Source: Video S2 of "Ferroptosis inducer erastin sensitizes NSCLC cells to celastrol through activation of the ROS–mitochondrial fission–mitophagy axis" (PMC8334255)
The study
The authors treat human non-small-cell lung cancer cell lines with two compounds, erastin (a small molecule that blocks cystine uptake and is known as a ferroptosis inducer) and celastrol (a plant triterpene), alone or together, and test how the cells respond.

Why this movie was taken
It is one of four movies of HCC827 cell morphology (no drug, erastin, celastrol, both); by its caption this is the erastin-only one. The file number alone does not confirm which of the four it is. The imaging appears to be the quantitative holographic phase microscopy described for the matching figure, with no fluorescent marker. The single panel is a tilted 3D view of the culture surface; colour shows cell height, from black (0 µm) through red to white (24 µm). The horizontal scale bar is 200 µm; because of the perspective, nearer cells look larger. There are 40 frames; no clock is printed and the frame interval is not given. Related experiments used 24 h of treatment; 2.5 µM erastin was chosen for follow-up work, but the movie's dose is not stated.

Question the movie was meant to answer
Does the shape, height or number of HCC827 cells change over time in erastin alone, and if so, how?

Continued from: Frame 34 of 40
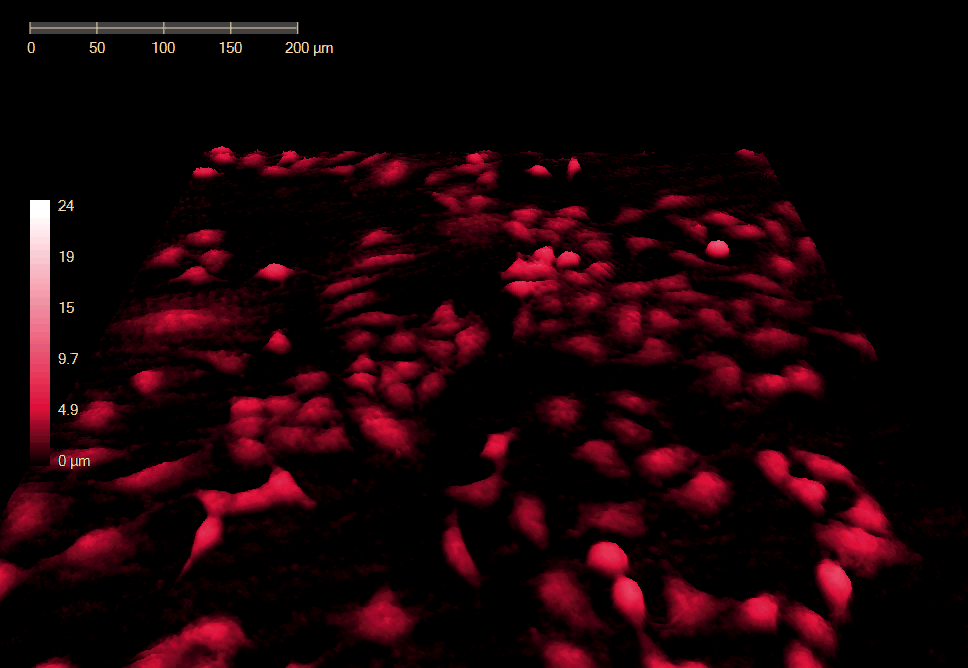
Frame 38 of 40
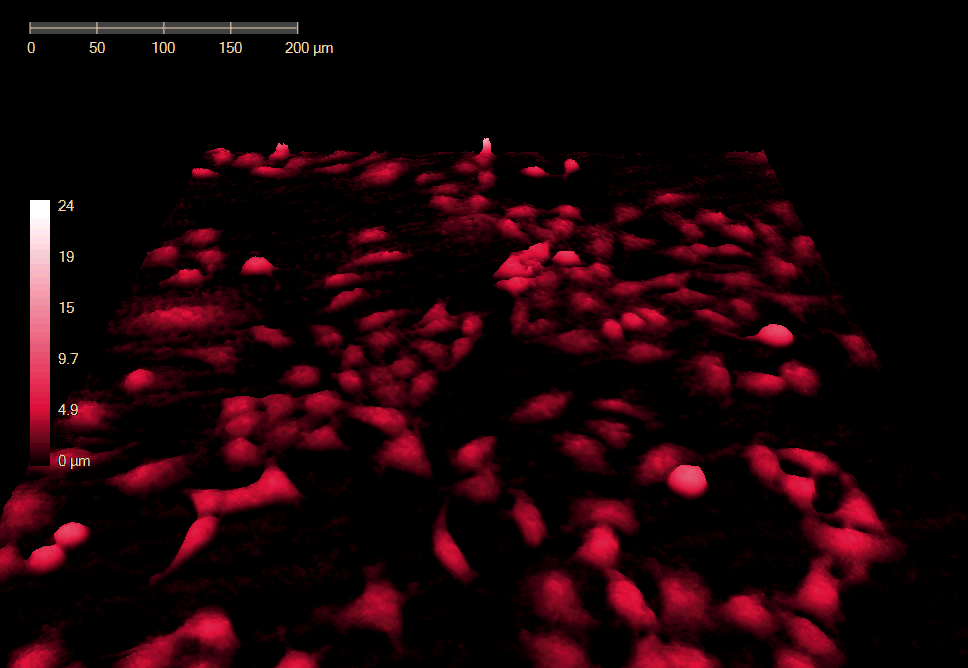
HCC827 cells are still dividing briskly, and two cells that had looked possibly injured have now spread. The slow sister near the right edge falls from about 8.5 to 5.6 µm and broadens into an angular shape touching its neighbour, about thirty frames after its probable birth. The smoother cell of the front pair also drops and becomes angular. Both changes favour delayed focal-adhesion building over progressive injury.

The rounded cell farther right splits within a frame, confirming mitosis. A large spread cell at the front of the central cluster swells into a tall lemon shape, then becomes two lower cells in successive frames. Another at that cluster's edge and one in the right cluster also become pairs that quickly lose height, while a near-left cell goes from spread to dome to touching pair.

Two spread cells on the right have just domed, one trailing a thin process that may be a retraction fibre; mitotic entry is likely. At the back left, the slowly contracting cell stays domed at 7–8 µm without splitting, so its fate is open, whereas its neighbour has flattened again. No ballooning or rupture spreads, so erastin has not visibly exhausted the cells' antioxidant defence, although glutathione itself is not measured.

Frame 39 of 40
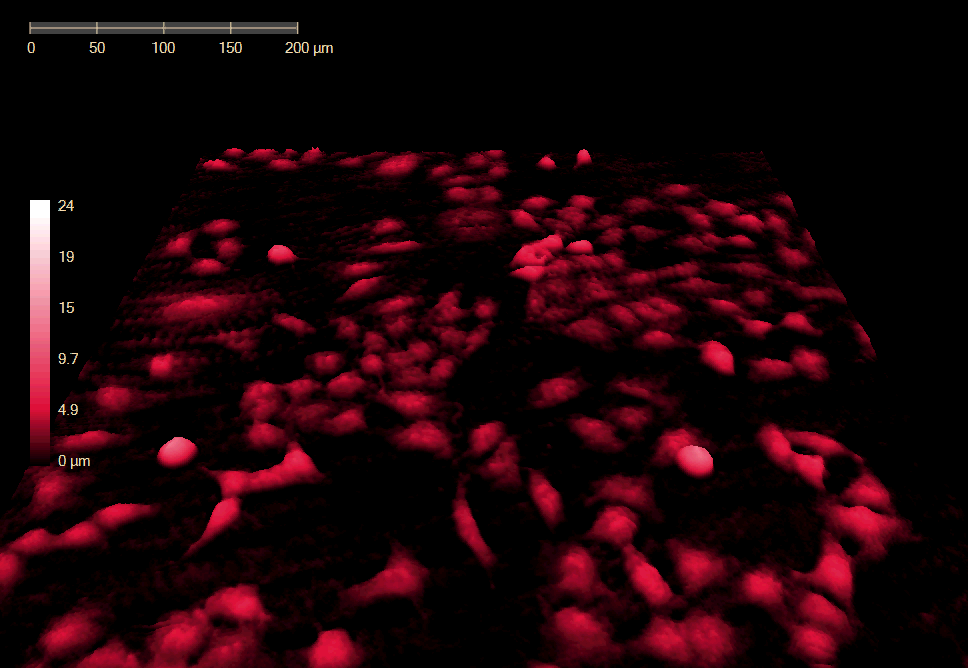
HCC827 cells are still moving through mitosis one frame at a time. The domed cell on the right that trailed a thin process has been replaced by two lower cells on either side of its position. It was therefore dividing, which supports reading the process as a retraction fibre, and the daughters' low relief fits rapid re-adhesion. The other right-hand dome stays tall, smooth and undivided, so mitosis remains likely but unproven.

Two cells go the other way: the broad cell in front of the new daughters and a spread cell on the left have each pulled into a dome. Both are probably entering mitosis by releasing focal adhesions and stiffening the actomyosin cortex. The near-left touching pair has meanwhile flattened and elongated, consistent with renewed integrin adhesion, and the small paired cells in the right cluster have lost height.

The rear group remains raised without further swelling. Adhesion and division thus continue, with no visible ferroptotic wave; ripples in the background do not represent membrane damage.

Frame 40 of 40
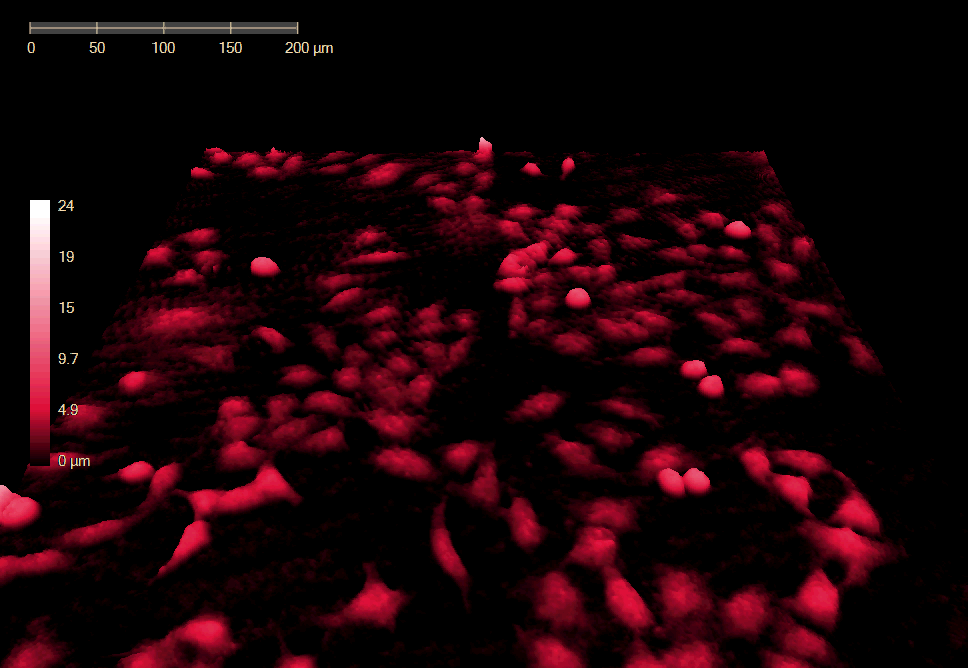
HCC827 cells end the movie still dividing. Both right-hand domes have split into touching pairs of smooth, still-tall daughters, confirming that they were in mitosis and had not detached. The near-left dome gives way to two lower cells, one already elongated, so cleavage and the start of re-adhesion probably both fell within this step. A low cell at the left edge has become tall and looks two-lobed, though the edge cuts it off. One cell in front of the rear group and another at the back right have newly rounded and are probably entering mitosis. The slowly contracting cell at the back left is now a smooth dome nearly 10 µm tall, still unsplit after about ten frames of rise; delayed mitosis, failing adhesion or early injury remain possible.

Over the movie, erastin alone leaves a more crowded culture of attached, proliferating cells, with roughly twice as many height peaks as at the start, and height changes that mostly follow mitotic rounding and respreading. The cells may retain enough cysteine and glutathione, or other lipid-peroxide defences, but uptake and peroxidation are unmeasured. Modest slowing of growth cannot be excluded from one field; widespread ferroptotic rupture is not seen.

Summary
HCC827 cells grip the substrate, round up to divide, then re-adhere, so their height largely follows the cell cycle. Mitotic rounding normally involves released focal adhesions, a stiffened actomyosin cortex and osmotic swelling [PMC10104879]; daughters rebuild integrin adhesions. The interval is unknown, so times are frame numbers.

At frame 1 the cells are sparse, with much bare surface. Early domes split into pairs by frames 7–12, and division continues, including a burst by frame 28 and fresh pairs at frame 40. Many cells go from spread to dome to two lower daughters within two or three frames. Repeated division makes the culture visibly denser, with low, packed clusters at the centre and rear, and angular or spindle cells in front.

Erastin is known to block cystine uptake through system xc⁻, which can deplete glutathione and disable GPX4. No widespread ballooning, rupture or detachment appears. The cells probably keep enough lipid-peroxide defence, but none of these molecules is measured.

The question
Yes: number, shape and height all change, mostly as expected of growing cells. Cell number roughly doubles, from about 70 to 145 height peaks (approximate, because crowded cells merge). Median peak height slips slightly, from about 4.5 to 3.8 µm, as the culture packs. Most cells become tall only briefly, at mitosis, then flatten (frames 22–23, 28 and 38–40); the exceptions are the slow sister, a rear group raised from frame 6 onward and one cell that domes slowly after frame 30. Shape alternates between domes and spread, spindle or polygonal forms.

The untreated companion movie looks similar, rising from about 65 to 150 peaks in 37 frames, with median height also falling. In the erastin-plus-celastrol movie the count stays near 76, and the fraction of cells above 7 µm climbs from about a fifth to over three quarters before falling back as they retract. Erastin alone therefore shows nothing like that collapse here. Each condition is one field of unknown dose and frame interval, so slower growth or occasional deaths cannot be excluded. Another study found parental HCC827 sensitive to erastin in a 48 h assay [PMC9904911], so this survival may depend on dose and time.

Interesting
1. One of two probable sisters near the right edge spreads at once, whereas the other stays about 8–10 µm tall for nearly thirty frames, tapering gradually and flattening to 5.6 µm by frame 38. This could reflect unequal adhesion machinery or transient stress. The delay is clear; its cause is not. Lineage tracking with paxillin and lipid-peroxidation reporters, with and without erastin, would test this.

2. A spread cell at the back left contracts slowly from frame 30 and reaches nearly 10 µm at frame 40 without splitting, whereas most dividing cells round and split within one or two frames. It could be in delayed mitosis, losing adhesion or the first injured cell; a neighbour that contracted over frames 29–35 flattened again. The slow rise is certain, its cause is not. Longer imaging with a DNA stain and a lipid-peroxidation reporter would decide.

3. A broad, low form at the left persists from frame 1 to 40, about 4.5 µm high, without an obvious division. It shifts with its neighbours when the field moves at frame 39, so it probably lies on the culture surface and is not fixed optical background. It could be a large polyploid or senescent cell, or several merged cells; confidence is low. DNA, membrane and senescence stains at that site would distinguish these.

